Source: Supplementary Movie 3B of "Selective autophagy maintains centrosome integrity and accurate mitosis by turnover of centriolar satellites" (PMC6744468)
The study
The authors use siRNA to deplete autophagy factors (ULK1, ATG7 or ATG5) in cultured human U2OS osteosarcoma cells and compare cell division with that of control-siRNA cells, by live imaging and in fixed cells.

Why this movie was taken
It is part of the live imaging of mitosis in cells treated with ATG7 siRNA (label siATG7). ATG7 is a core autophagy protein. The cells stably express mRFP-α-tubulin (microtubules, including the mitotic spindle) and H2B-GFP (chromatin). This file is a single greyscale panel; it appears to be the tubulin channel, but no label says so. Z-stacks were taken with a ×40 objective every 5 min, starting 48 h after the first silencing, then deconvolved and projected. The printed clock runs from −5 to 230 min; time is counted from nuclear-envelope breakdown (NEBD). Scale bar 10 µm. A white arrow is drawn on some frames; the available text does not explain it.

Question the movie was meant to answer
How do the spindle and its poles look and behave before and after NEBD in an ATG7-depleted cell, and how long does mitosis last?

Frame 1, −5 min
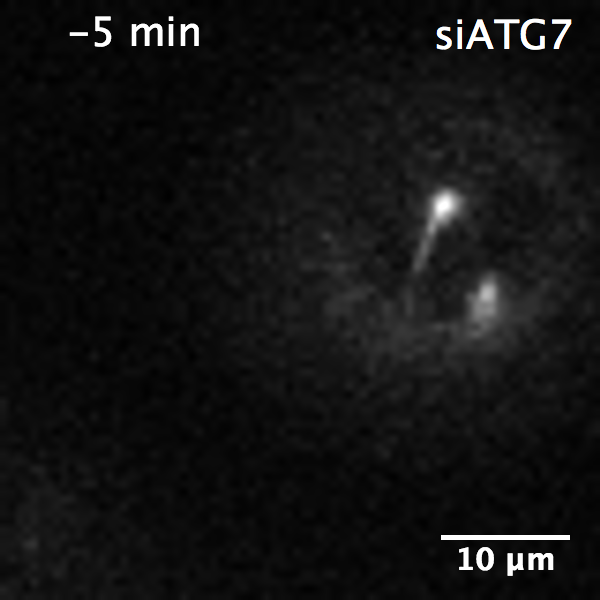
A human U2OS cell is about to enter mitosis, and its mRFP-α-tubulin reports where microtubules are dense. In a normal cell, the centrosome duplicates once during S phase. In late G2 and prophase the two centrosomes gather γ-tubulin-rich pericentriolar material, nucleate more microtubules and are driven apart by motors such as Eg5 and dynein. After NEBD their microtubules reach the chromosomes, and two focused poles pull sister chromatids apart once every kinetochore is attached, usually within about an hour. ATG7 drives the lipidation of LC3-family proteins needed to build autophagosomes. Depleting it asks whether autophagy keeps centrosome number, composition or integrity in order, and so whether the spindle stays bipolar and mitosis stays on time.

Five minutes before NEBD, the cell already has two separate microtubule-organising sites, about 8 µm apart. They are unequal. One is a compact, bright aster with a straight microtubule bundle several micrometres long. The study's two-channel panel of the same cell places it over the middle of the nucleus, about 16 µm wide, in a small gap in the condensing chromatin, so it probably presses into the nuclear surface. The other, dimmer and less tightly focused, sits at the nuclear rim. That could mean uneven microtubule nucleation or a loosened pole, but a difference in depth could also contribute, and one frame cannot count centrosomes.

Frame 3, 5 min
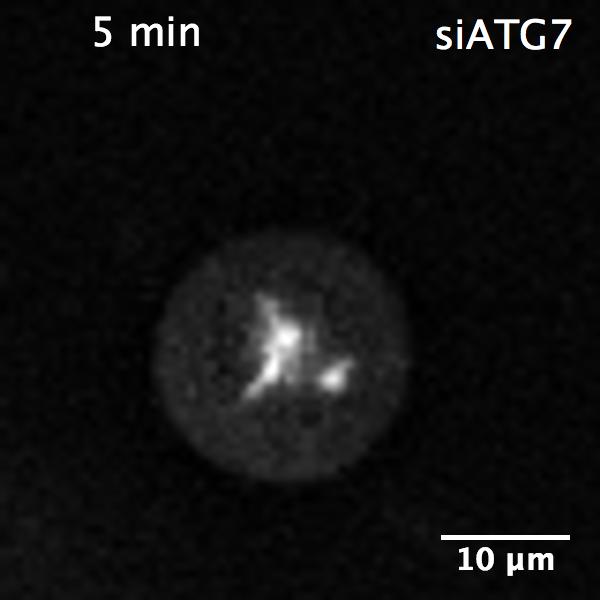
The cell has rounded up, broken down its nuclear envelope and begun building a spindle, but the microtubules are not assembling evenly around two poles. At 0 min the cell is a sphere about 22 µm wide filled with diffuse tubulin, and the nuclear shadow is gone. This fits disassembly of the interphase array into soluble dimers that now reach the chromosomes. Both organising sites were then compact, so the earlier looseness of the dimmer one was not lasting.

By 5 min one site has grown into a branched mass about 8 µm long, with a second bright spot and two arms, while the other stays small with a short spur. The extra spot could be a third pole, perhaps from an extra centrosome or split pericentriolar material, or just microtubules bundled on chromosomes, since normal early prometaphase is also untidy. The two original sites now lie about 5 µm apart, although spindle tilt can shorten this in projection. Persistence will decide.

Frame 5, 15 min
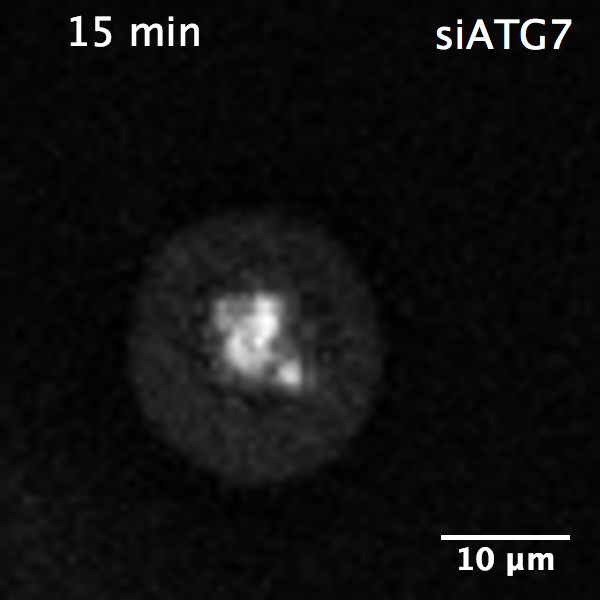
The cell is packing its microtubules into a dense, lopsided spindle mass instead of stretching them between two matched poles. By 10 min the long arms have gone and the larger site has become a compact body about 6 µm across, with bright spots around a dimmer centre. The arms were therefore probably transient bundles that were captured by chromosomes or drawn inward by motors. The bright spots rearrange again by 15 min, so none can yet be called a stable third pole.

The smaller site does persist. It rounds into a bright focus at 10 min, then dims, while faint fibres seem to tie it to the main mass by 15 min. It stays only about 4–5 µm from the centre of that mass, so there is no clear pole separation, whereas many normal U2OS spindles are recognisably bipolar by now. Weak outward sliding or an extra or fragmented pole could explain this, but so could a bipolar spindle seen nearly end-on. There is no sign of anaphase.

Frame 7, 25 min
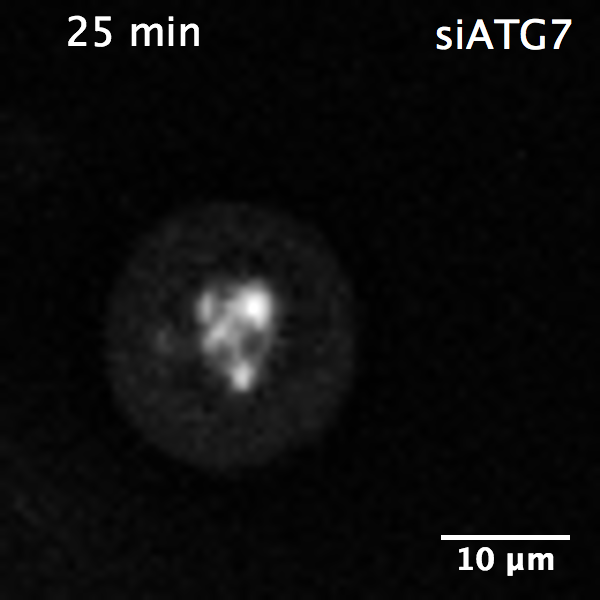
The cell is now opening its compact microtubule mass into a wedge-shaped spindle, with the persistent small focus acting as one pole and a broad, split end opposite it. At 20 min the main mass is still a dense body with a mottled, dimmer interior, while the small focus brightens and a curved bundle links the two. By 25 min fibres run from that focus around dark gaps, probably occupied by chromosomes, to a large bright focus about 6 µm away and a weaker one about 4 µm beside it.

This arrangement makes a purely end-on bipolar spindle less likely, although tilt could still shorten the distance. The split end could be an extra or fragmented pole, or kinetochore fibres not yet gathered by dynein and NuMA. A faint tubulin patch beside the mass at both 20 and 25 min may be a minor aster or stray bundle. At 25 min the cell shows no anaphase, but this is not yet clearly a delay.

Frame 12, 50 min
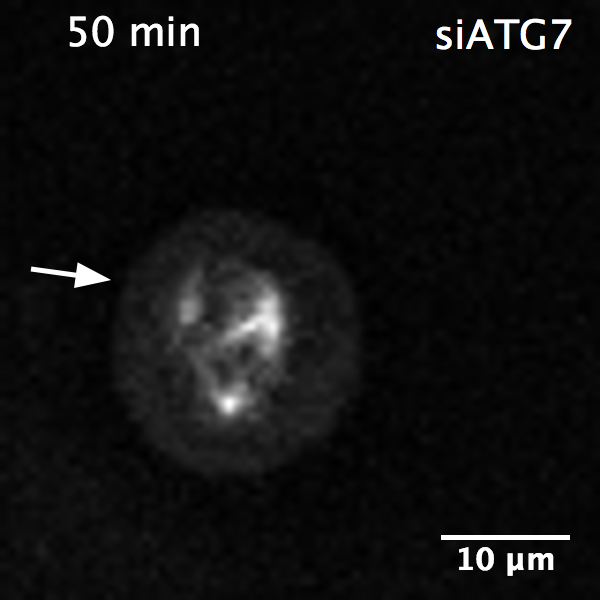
The cell first draws its microtubules into an almost bipolar spindle, then shows a third focus, so the spindle is now three-cornered. The persistent small pole moves from about 5–6 to 7 µm from the large one, consistent with outward sliding. By 40–45 min the two cap an elongated spindle, though the large end stays broad and splayed.

At 50 min a weaker focus with a short tail stands 6 µm to the side of the large pole, and faint fibres run toward the small pole. The unexplained arrow probably marks it. A separate patch on this side at 30 min and a faint arc at 35 min suggest a minor aster that joined the spindle and came away again, as when clustering by motors such as HSET fails. Fragmented pericentriolar material, split centrioles or spindle rotation could also do this, and tubulin alone cannot show centrioles. There is still no anaphase, perhaps because poorly attached kinetochores keep the checkpoint active, but 50 min alone is not clearly abnormal.

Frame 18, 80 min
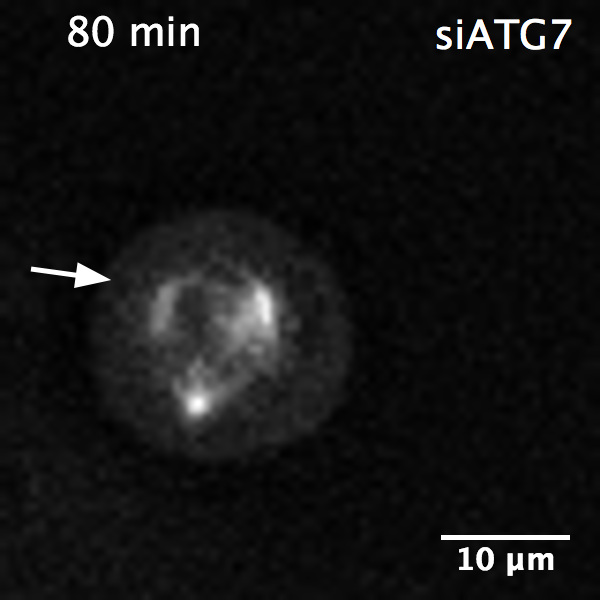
The cell is holding a three-cornered spindle instead of gathering it into two poles. The third site persists from 50 to 80 min, so it is not a passing bundle, and rotation of an ordinary bipolar spindle is now an unlikely explanation. It moves from about 6 to 8 µm from the large pole, while the small pole moves from about 7 to 9 µm from it, as expected if sliding motors push the sites apart without clustering motors reuniting them.

The three sites are not equal. The small pole stays compact, and most fibres run between it and the broad large pole, clearest at 65–75 min. The third stays a dim bar several micrometres long, linked to the large pole by a faint arc at 80 min. The study's chromatin view of this cell shows chromosomes drawn into three arms lying between the sites by 80 min, so the third site probably acts on kinetochores as a weak pole, perhaps built on fragmented pericentriolar material, rather than being only a stray fibre bundle.

At 80 min the cell is still round and undivided. The matching control-siRNA cell was already in anaphase at 50 min, but another control recording in the study reached anaphase only at about 90 min, so this is slow without yet being outside the control range. Unattached kinetochores probably keep the checkpoint on, though imaging stress could contribute.

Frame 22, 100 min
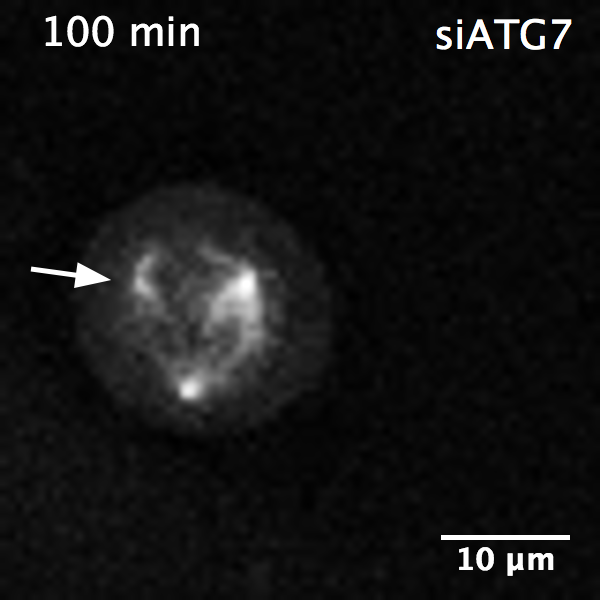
The cell is consolidating its three-cornered spindle into something closer to a true tripolar one. The third site, until now a dim bar, becomes a curved bundle from 85 to 95 min. By 100 min it is a shorter, bent structure with a brighter vertex and fibres fanning inward, so it looks more like a weak pole than a stray bundle. The large pole also tightens, from a streak into a compact focus with several diverging bundles, probably as dynein and NuMA gather fibre ends.

At 95 min, arcs from the large and third sites face each other across a small gap, probably occupied by chromosomes, while faint fibres also run from the small pole toward the third. The sites stay about 8–9 µm apart, suggesting that outward and inward forces are nearly balanced and that clustering is not winning.

At 100 min there is still no anaphase, which makes a checkpoint-dependent delay more likely. Tubulin still cannot distinguish an extra centrosome from a fragmented one.

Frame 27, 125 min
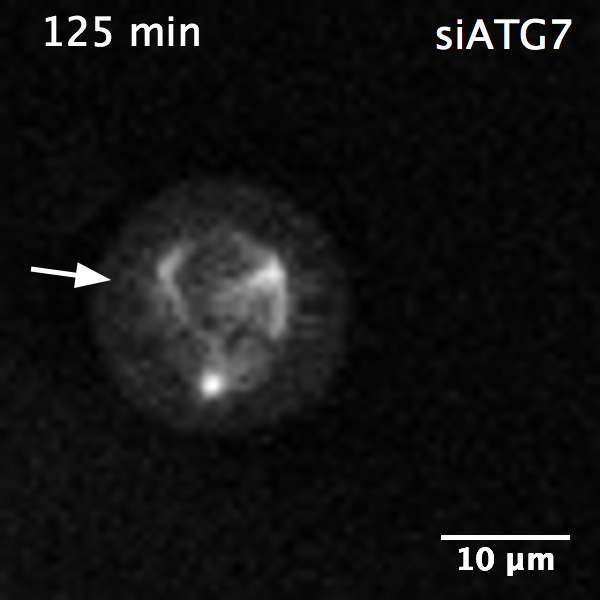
The cell keeps its tripolar spindle in a stalled, dynamic balance: fibres are remodelled, but no pole is lost or merged. The third site alternates between a curved bundle and a dim bar, and by 125 min is a clear V, one arm running almost to the small pole. An arc toward the large pole at 110 min and this later arm strengthen the case that it is a real pole, though those links come and go. Fibres joining the large and small poles are most continuous at 115 min, then the large pole's fibres spread into several bundles, probably as kinetochores release and recapture microtubules.

The poles remain about 8–10 µm apart, forming a nearly even triangle, so clustering is still not winning. The third site lacks the small pole's compact bright focus, perhaps because it has little pericentriolar material or no centrioles.

Just over two hours after NEBD, there is no spindle disassembly or furrow. This is now a clear mitotic delay, probably maintained by the checkpoint, although attributing it to ATG7 loss requires the control cells.

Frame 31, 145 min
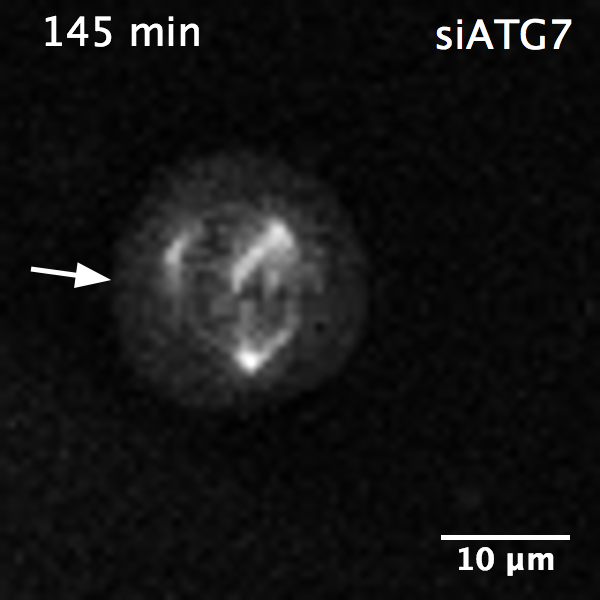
The cell is strengthening one spindle axis, between the large and small poles, but the spindle stays tripolar because the third site keeps its share of the chromosomes. The small pole, nearly a bare focus at 125 min, grows a fibre arm toward the large pole at 130 min and is a clear V by 135 min. The large pole's fibres gather into a thick bundle, and from 135 min fine fibres bridge the two poles. By 145 min the two half-spindles face each other across a dim gap. In the study's chromatin view of this cell, that gap is filled by one arm of a three-armed chromosome plate, so kinetochores there have probably captured fibres from both sides.

The third site loses its long arm by 130 min and remains a short bar of varying brightness, with only faint fibres toward it at 145 min. Yet a thick chromosome arm still lies between it and the large pole, and a smaller group between it and the small pole. It is therefore probably a weaker nucleator that still holds kinetochores, rather than a pole that has dropped out. It remains about 8 µm from the large pole and 9–10 µm from the small one, so it is not being clustered.

The large and small poles stay about 10 µm apart in a round cell, with no sign of anaphase, so the delay continues.

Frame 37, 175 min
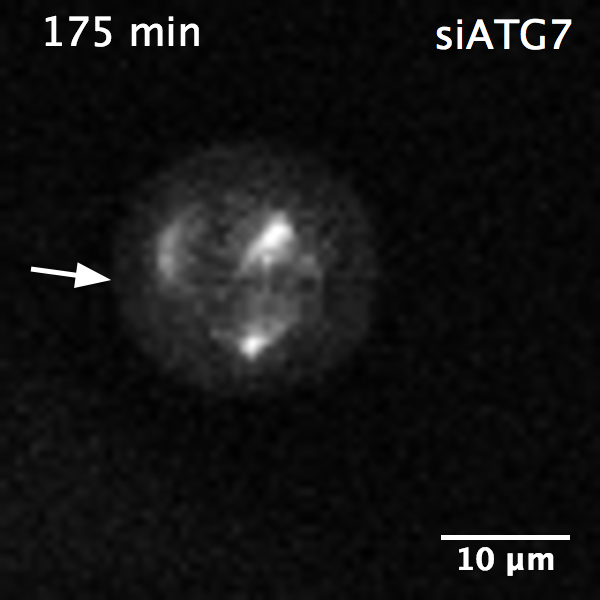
The cell completes fibre connections along its strongest axis, between the large and small poles, yet the spindle is still tripolar and mitosis does not end. The half-spindles that faced each other across a gap at 145–150 min are joined by 155 min into an almond-shaped spindle with a continuous curved bundle along one side. The fibres then loosen, re-form in part at 170 min and are diffuse again at 175 min, when the large pole is a short, thick body. This is probably continuing kinetochore-fibre turnover, not steady progress. The two poles also draw closer, from about 10 to 9 µm.

The third site's bar bends into a crescent opening toward the other poles, clearest at 170–175 min, as if fibres fan inward around chromosomes it still holds. The study's chromatin view of this cell agrees: a three-armed plate persists through 175 min, one thick arm lies between the third and large poles, and a few chromosomes sit outside the poles. The third site remains 8–9 µm from the large pole, so it is neither absorbed nor lost. Chromosomes off the plate, or badly attached to three poles, could keep the checkpoint active, although neither channel reports attachment.

Nearly three hours after NEBD, the cell is still round and undivided.

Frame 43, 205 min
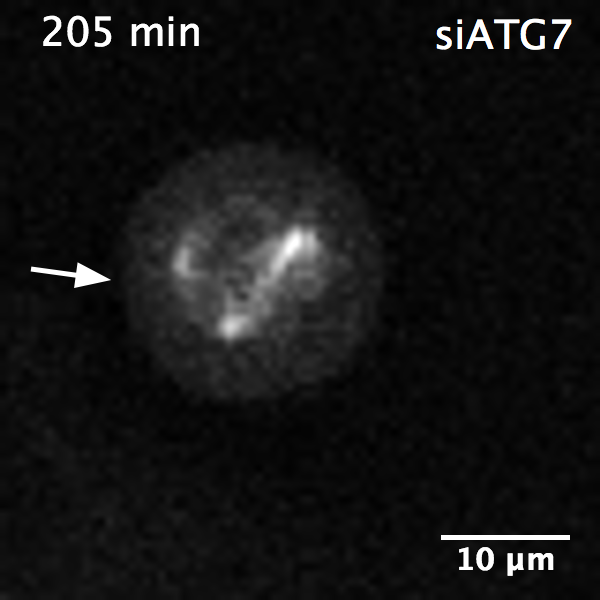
The cell's main axis re-forms as a fibre bundle, but the spindle is shortening and its chromosome plate is breaking up. A bundle from the large pole lengthens from 185 min and nearly reaches the small pole by 190–195 min. At 200 min two curved bundles enclose a spindle-shaped space, and by 205 min one thick bundle dominates. The small pole meanwhile moves inward, from nearly 6 to about 4.5 µm from the cell centre, and the distance between the two poles falls from about 9 to 7–8 µm.

The study's chromatin view of this cell shows why this is probably not a recovery. From 185–190 min the three-armed plate spreads into scattered chromosomes, and chromatin across the middle of the axis falls to about half. The bundle is therefore probably made increasingly of bridging microtubules. Long metaphase arrests by other means also end in such scattering, through uneven loss of sister cohesion under spindle pull (PMC3149067). That would fit here, though single chromatids are not resolved.

The third site, again a bent focus with fibres opening inward, goes from about 9 to 6 µm from the small pole while staying about 9 µm from the large one. Most of that approach is the small pole moving, so it need not be active clustering. The large pole looks doubled at 200–205 min, perhaps splitting or just splaying its fibres. With no furrow or ordered anaphase, the delay now exceeds three hours.

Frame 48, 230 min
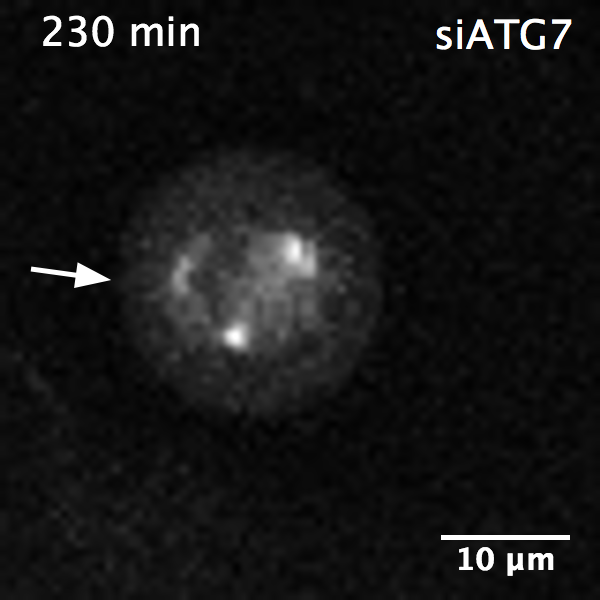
The cell ends the recording still in mitosis with three spindle poles on a shortened spindle. The third site stays about 6–7 µm from the small pole and 9 µm from the large one, and the large and small poles stay 7–8 µm apart, so the inward movement seen at 205 min has stopped without merging any poles. The third site nearly fades at 225 min but returns as a crescent by 230 min, which fits a weak, persistent pole.

The main axis loosens again. Its bundle is still nearly continuous at 215 min, thins by 225 min, and at 230 min becomes diffuse fibres, leaving the small pole a compact focus. The study's chromatin view of this cell shows chromosomes dispersed through the spindle, with only one dense arm of the old plate left, so most kinetochores probably no longer hold fibres under balanced tension. The large pole again looks doubled, its two spots under 2 µm apart. Centriole disengagement occurs in long-arrested cells with scattered chromosomes (PMC3149067) and could explain this, as could pericentriolar fragmentation or just splayed fibres.

With no ordered anaphase or furrow, mitosis lasts at least 230 min, and its outcome is unseen. Continued checkpoint signalling is the likeliest cause. The study's control recordings reached anaphase at about 50 and 90 min, so this is clearly prolonged, but one cell cannot tie it to ATG7 loss, and centriole markers would be needed to tell extra centrosomes from fragmented ones.

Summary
In mitosis, two centrosomes normally organise a bipolar spindle, and the checkpoint delays anaphase until every kinetochore is attached. Motors slide poles apart, gather fibre ends and cluster extra poles. In this ATG7-siRNA cell, tubulin shows two unequal organising sites over the nucleus at −5 min. The cell rounds by 0 min, then packs its microtubules into a lopsided mass until about 20 min. That mass opens into a wedge with a split end at 25 min and is almost bipolar by 40–45 min. A third site stands apart at 50 min and becomes more pole-like by 100 min. The poles then lie mostly 8–10 µm apart while fibres form and loosen between them. In the study's two-channel panel of the same cell, chromosomes form a three-armed plate between the poles until about 180 min. The axis between the large and small poles strengthens from 130 to 155 min and weakens by 175 min. From 185–190 min the plate scatters, the small pole moves inward and the main axis shortens to 7–8 µm, even as a thick bundle joins its poles at 205 min. At 230 min the cell is still round, three-poled and undivided, probably held by the checkpoint.

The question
The movie answers this partly. Before NEBD (−5 min), two unequal sites are visible and no third is resolved. After NEBD, the spindle is compact and irregular (5–25 min), then nearly bipolar (40–45 min), then three-cornered from 50 min to the end. The frames at 100, 125, 145 and 230 min show this best. Mitosis lasts at least 230 min, because no frame shows an ordered anaphase or a furrow. By comparison, the matching control-siRNA cell has a bipolar spindle by 5 min and is in anaphase at 50 min, and another control recording reaches anaphase at about 90 min. The delay is therefore clear, but its full length and outcome are unseen. Single cells cannot show that ATG7 loss is the cause, and tubulin alone cannot distinguish extra centrosomes from fragmented ones.

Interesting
First, the third pole separates visibly only after NEBD and stays weak, with no lasting compact focus, yet chromosomes line up between it and the other poles. It may be fragmented pericentriolar material or an acentriolar pole rather than a full extra centrosome, although one hidden within another pole is possible. Confidence is good that it works as a pole and low on its origin. Live centrin and pericentrin markers, imaged from G2, would test this.

Second, the strong bundle between the large and small poles at 205 min looks like restored bipolarity but forms while chromosomes scatter and leave the middle of that axis. Scattering after long metaphase arrest reflects uneven loss of sister cohesion in other cells (PMC3149067). Here the extra pole appears more than two hours before the scattering, so it is not a result of it. Confidence is high for scattering and moderate for cohesion loss. Paired centromere markers would show whether sisters have parted, and MAD2 imaging whether the checkpoint is still on.

Third, the large pole looks doubled at 200–205 and 230 min. Mitotic delay alone can fragment centrosomes and disengage centrioles in RPE1 cells (PMC5474744), so this could be a consequence of delay rather than of ATG7 loss. Confidence is low, since splayed fibres would look similar. Control cells arrested equally long with monastrol, which does not block separase or the APC/C directly, then stained for centrin, would help separate these.

